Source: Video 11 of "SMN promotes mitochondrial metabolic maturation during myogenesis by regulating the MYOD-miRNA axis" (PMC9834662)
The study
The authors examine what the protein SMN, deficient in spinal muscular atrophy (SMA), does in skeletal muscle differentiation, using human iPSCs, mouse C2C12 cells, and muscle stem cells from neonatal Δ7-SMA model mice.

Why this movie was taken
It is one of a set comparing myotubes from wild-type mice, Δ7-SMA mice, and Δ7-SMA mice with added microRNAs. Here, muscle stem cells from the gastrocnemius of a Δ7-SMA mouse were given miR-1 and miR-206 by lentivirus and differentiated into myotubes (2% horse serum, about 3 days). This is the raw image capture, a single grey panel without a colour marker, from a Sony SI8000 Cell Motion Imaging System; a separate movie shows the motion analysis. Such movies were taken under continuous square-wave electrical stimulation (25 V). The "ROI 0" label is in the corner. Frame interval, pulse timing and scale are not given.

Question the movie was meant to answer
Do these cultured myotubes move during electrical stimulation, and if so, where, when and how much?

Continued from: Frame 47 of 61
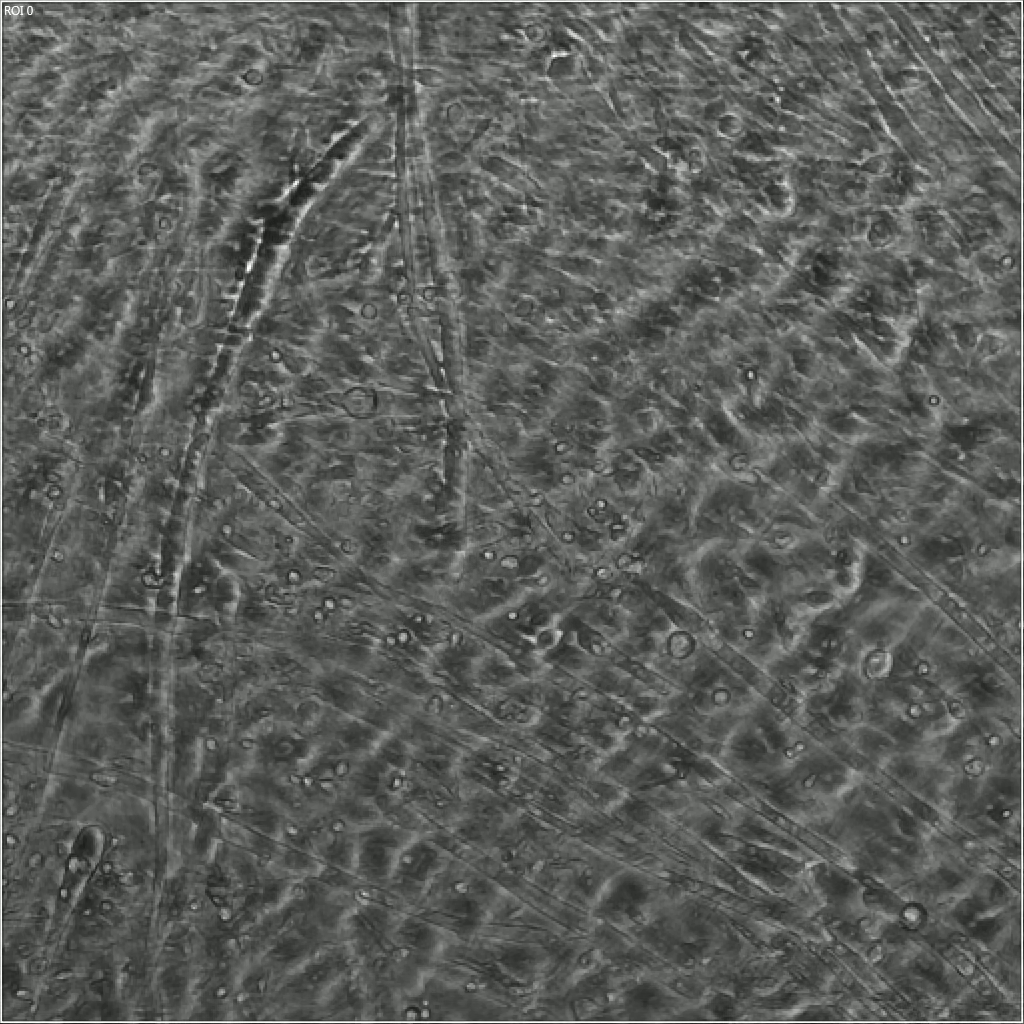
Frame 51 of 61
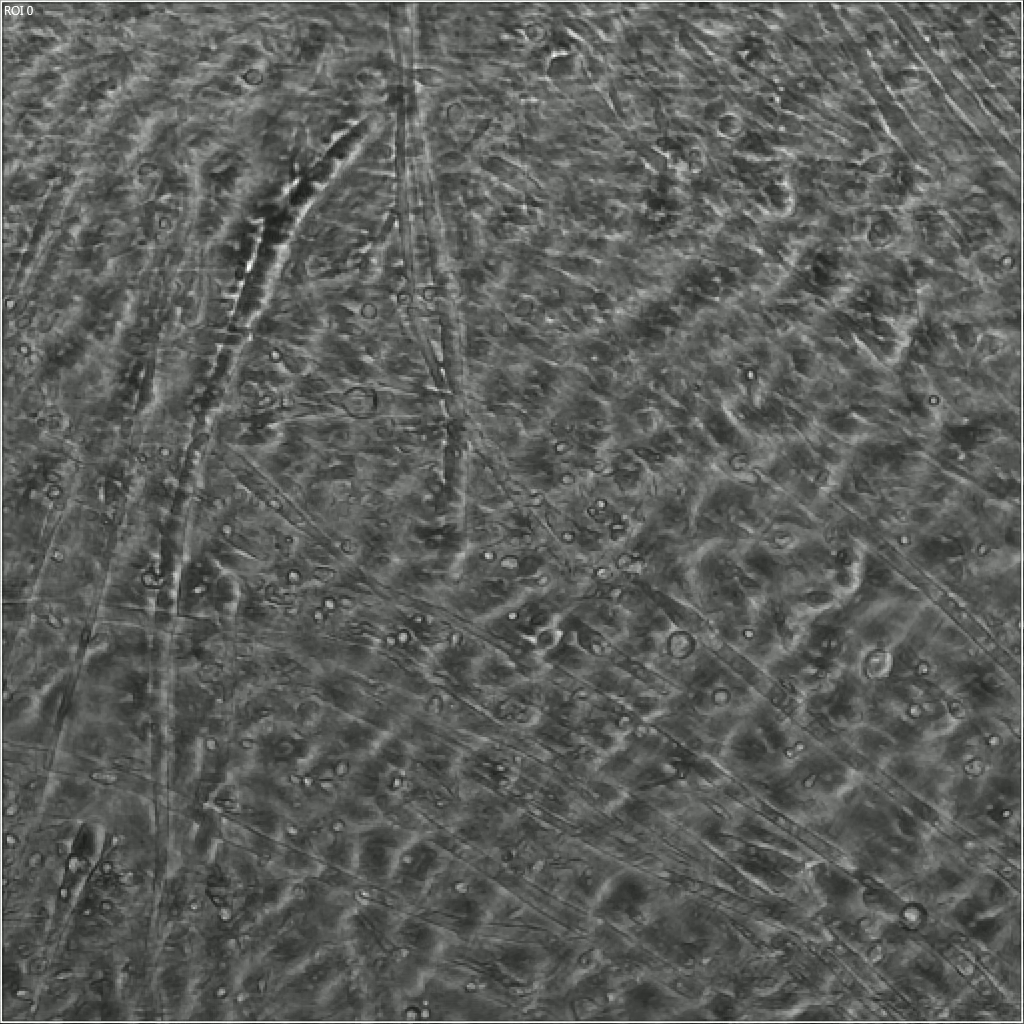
The curved myotube's upper end stays contracted while the other cells let go. Its tip remains drawn back from the long bundle for several frames and has only just begun to return in the latest one, when the dark body by the spur starts to open. By then the lower end of the long bundle, the blunt-ended tube at the lower left and the lower part of the curved tube have already recovered about two thirds of their movement.

The changing look of the blunt-ended tube is this return, not image processing. This is the third beat in which the lower structures relax about two frames ahead of the upper end, so the difference is a steady one. Calcium may be cleared more slowly in the upper stretch, or that stretch may be the more loosely held and so the last to recoil. The upper-right tubes stay still.

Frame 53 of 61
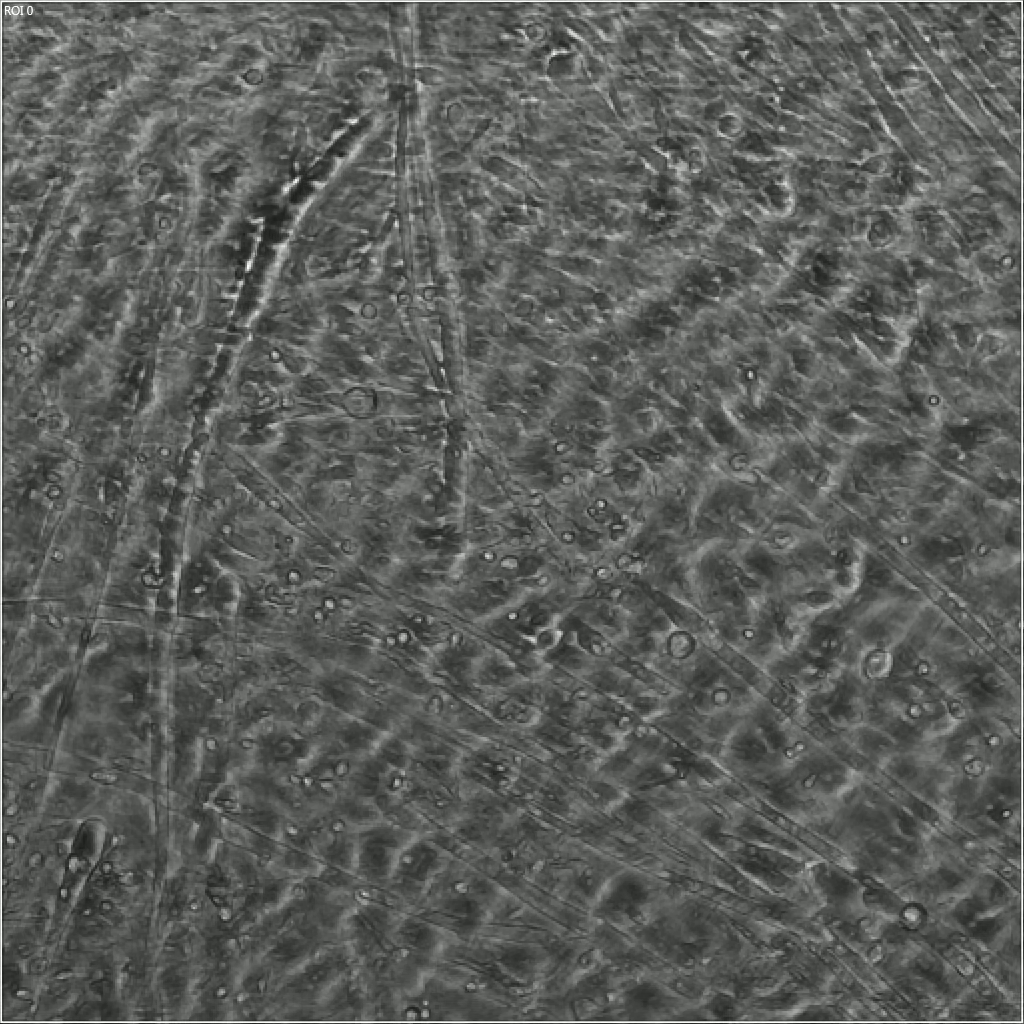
The curved myotube relaxes clearly. In these two frame steps its upper end slides back toward the long bundle over most of the distance it had moved, and the dark body by the spur separates again from the thickening below. The upper stretch is lengthening as cross-bridge force falls, presumably while SERCA returns calcium to the store.

The lower structures have already reached or nearly reached rest, so the movement is now almost entirely that of the upper end and the cells just beside it. It repeats the return seen after both earlier beats, in the same direction and over a similar number of frames, which excludes a one-way slip of the upper attachment as the explanation for the pulls.

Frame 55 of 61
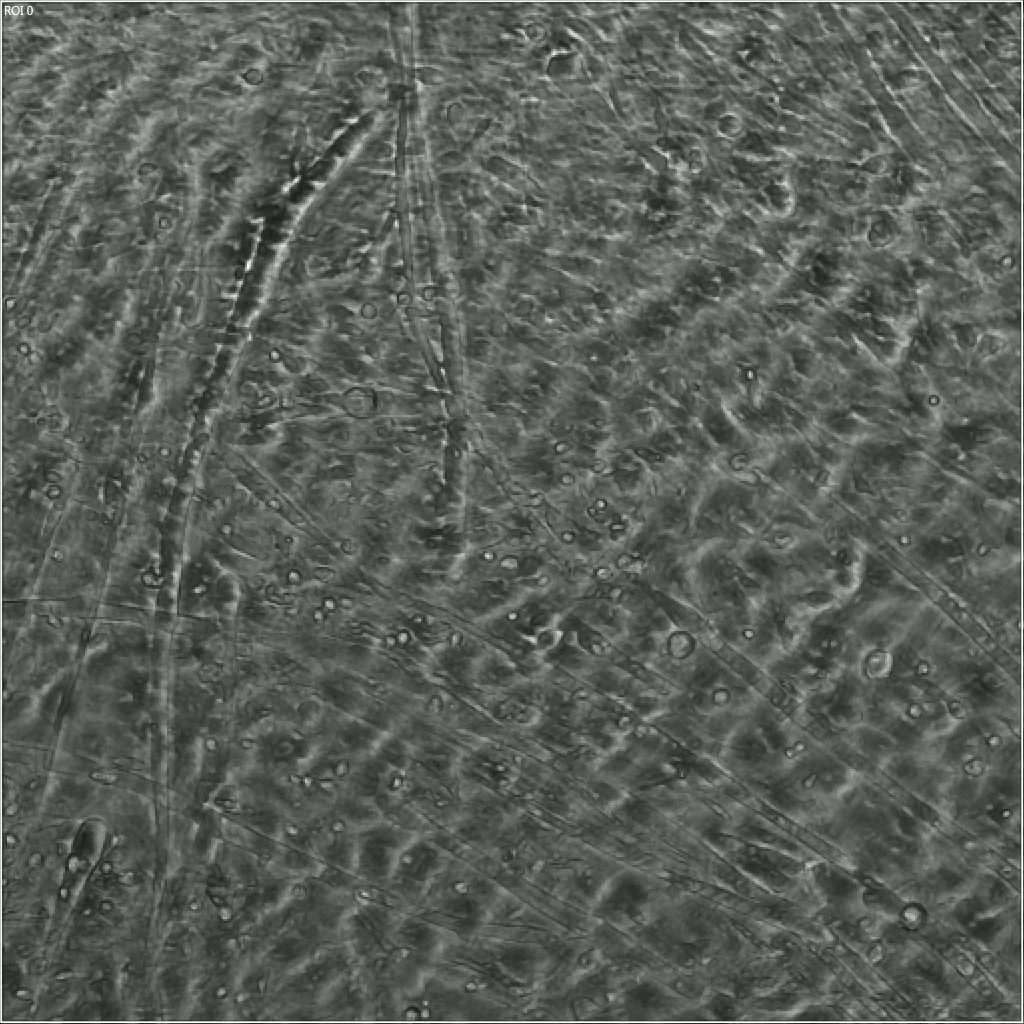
The curved myotube completes its third relaxation. Its upper end moves the last small distance back toward the long bundle in these two frame steps, slowing as it approaches its resting place, and the spur edge and the separated dark body take up their resting positions.

The long bundle and the blunt-ended tube are already still. Each of the three beats has now ended with the tube back where it began, so force rises and falls fully within every cycle, and there is no visible build-up of tension from beat to beat. This would fit a calcium store that empties and refills at the same pace as the beats, although calcium is not reported here.

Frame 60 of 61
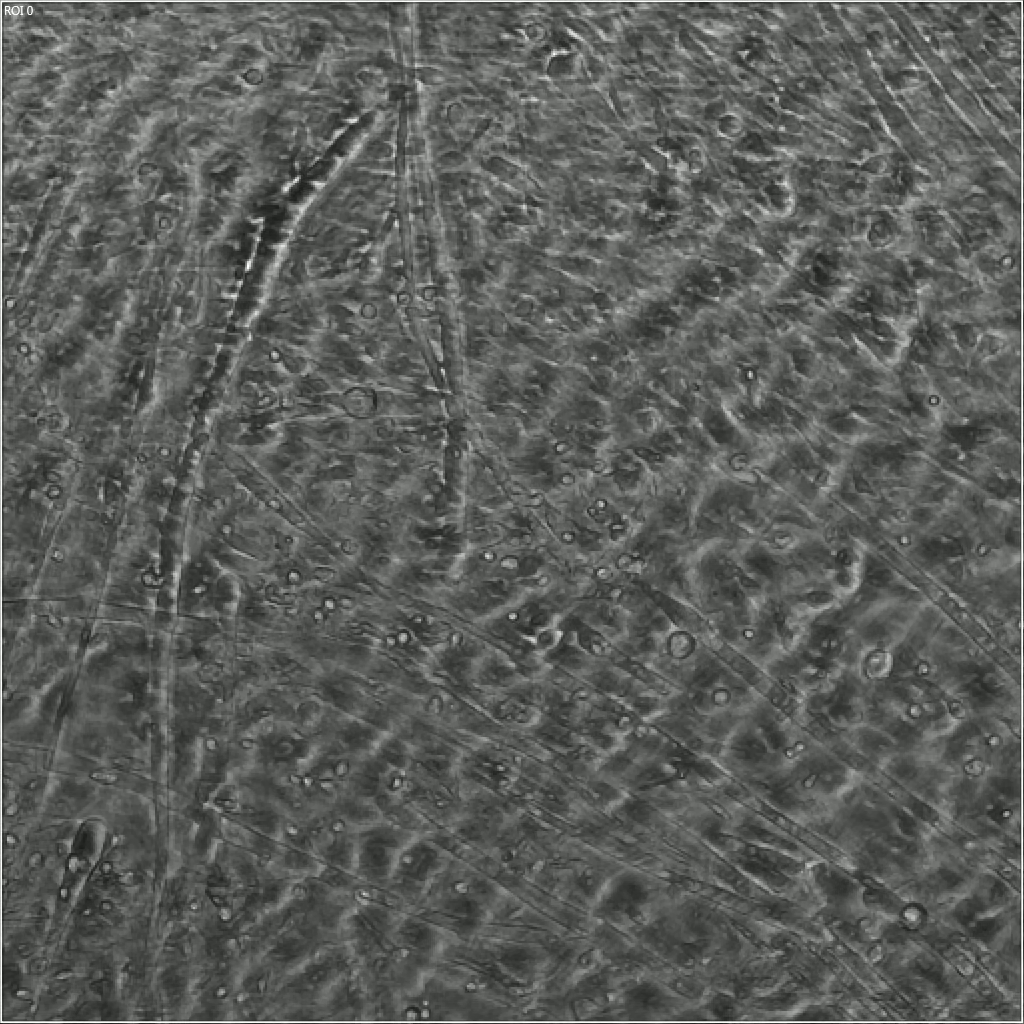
The myotubes rest between beats. The curved tube's upper end, spur and dark thickening keep their resting positions throughout, and the long bundle, the blunt-ended tube and most of the flatter cells are equally still, so no tube is visibly building force.

This pause matches those after the first and second contractions in length and position. About fourteen frames have passed since the third pull began, and the earlier pulls were sixteen to seventeen frames apart, so if the cells are being paced, the next contraction is nearly due. The stillness is therefore the expected end of a cycle and does not count against working excitation-contraction coupling.

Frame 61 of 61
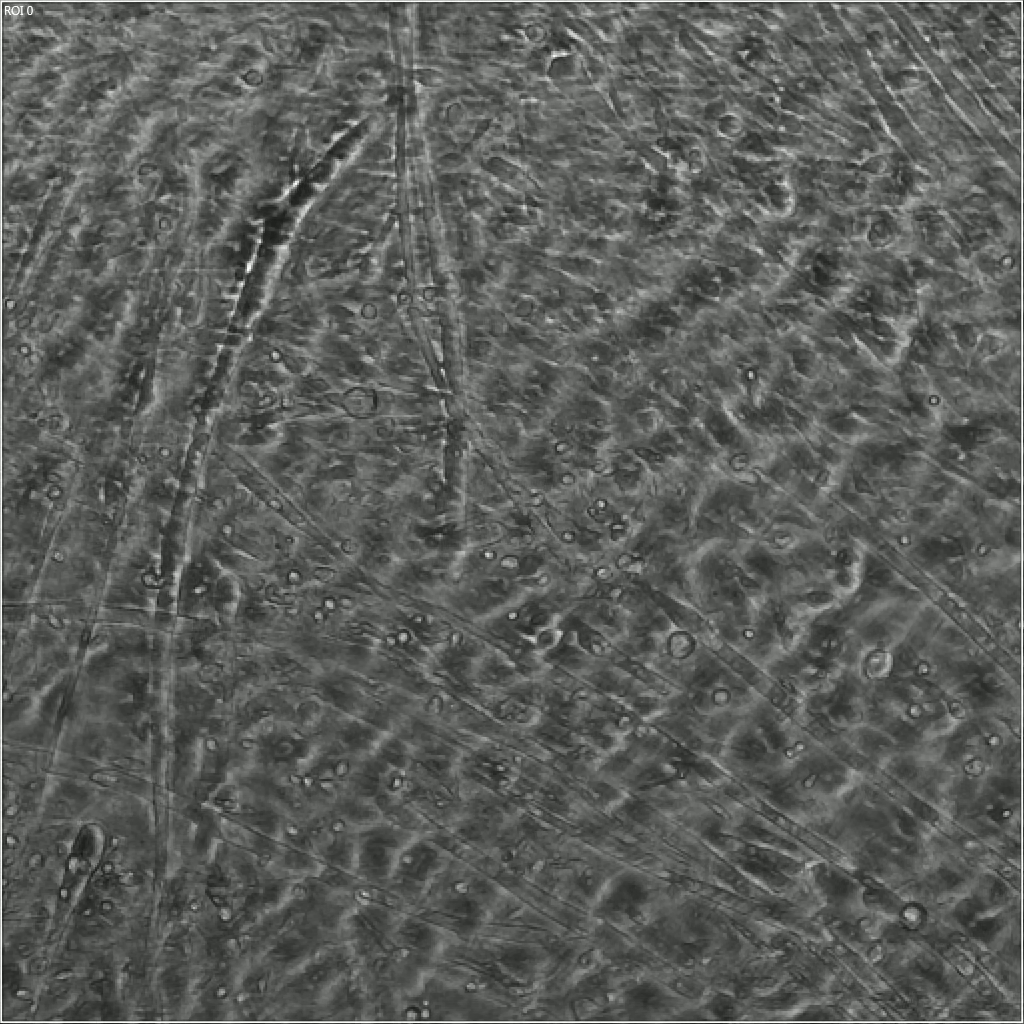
The curved myotube contracts for the fourth time. In one frame step its upper end draws back from the long bundle by almost a full beat, the dark body by the spur closes up toward the thickening, and the lower part shifts toward the inside of its curve, so the upper stretch shortens as myosin pulls on actin.

The lower end of the long bundle draws up and the blunt-ended tube at the lower left moves down its length in the same step, so the response is again shared by several cells. The upper-right tubes stay still.

This onset follows the third by about fifteen frames, against sixteen to seventeen for the earlier intervals. Four near-evenly spaced beats with a common onset point to electrical pacing, though without pulse times this is inferred. Some SMA-model myotubes given miR-1 and miR-206 can thus contract and relax repeatedly at a steady size, but what the microRNAs contributed cannot be judged from this movie alone.

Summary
Muscle stem cells from the SMA-model mouse have fused into long myotubes over a bed of flatter cells, and some of these tubes contract and relax in a regular rhythm. In such a tube, depolarisation releases calcium from the sarcoplasmic reticulum, myosin pulls on actin, and SERCA reuptake lets the tube relax. Only movement is visible here; calcium and force are inferred. No clock is shown, so times are frame numbers.

The movie opens as the curved, high-contrast tube finishes a relaxation. It then contracts four times, starting near frames 13, 29, 46 and 61, and returns fully to rest after each of the first three. Each pull takes about two or three frames and each return about six to eight. The lower end of the long bundle and a blunt-ended tube at the lower left contract in the same beats, and flatter cells near the curved tube are moved slightly.

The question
Largely answered. Where: the curved tube moves most. Its upper end slides along its axis away from the bundle, and its lower part shifts toward the inside of the curve; the bundle's lower end and the blunt-ended tube also move, one slender tube barely, and the upper-right tubes not at all. When: the beats are about 15 to 17 frames apart. How much: the upper end moves about a tenth of the tube's width, shortening the upper stretch by roughly one and a half to two per cent, and the other tubes move about half as far or less. Micrometres and seconds cannot be given.

The movements are probably paced. Intervals are nearly equal, separated cells start together, and a movie of untreated SMA tubes from the same set beats at about the same interval; paced C2C12 myotubes likewise contract in step with the pulses (PMC3534077). Without pulse times this remains an inference. That untreated field moved less, but so did a wild-type field, so single fields cannot rank the conditions or show that miR-1 and miR-206 helped.

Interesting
1. Only some tubes respond. This suggests uneven maturity, attachment or lentiviral delivery; that they differ is clear, the cause is a guess. After imaging, stain for sarcomeric α-actinin and detect vector and microRNAs in individual tubes.

2. The curved tube shortens mainly in its upper half, while its lower part is displaced sideways. Sarcomeres may be better assembled above, or adhesion firmer below. Confidence in the regional difference is high. Calcium imaging, sarcomere staining and traction-force mapping along one tube would separate failed activation from mechanical restraint.

3. The upper end relaxes about two frames later than the bundle's lower end and the blunt-ended tube, in all three complete beats. Slow calcium reuptake is one possibility, since SERCA1a is reduced in muscle of another SMA mouse model (PMC3852932); slow elastic recoil of a loosely held segment is another. Confidence in the order is good, in the cause low. Record faster with logged pulses and a calcium indicator: slow reuptake predicts a late calcium decay at the upper end, recoil predicts calcium falling everywhere at once.

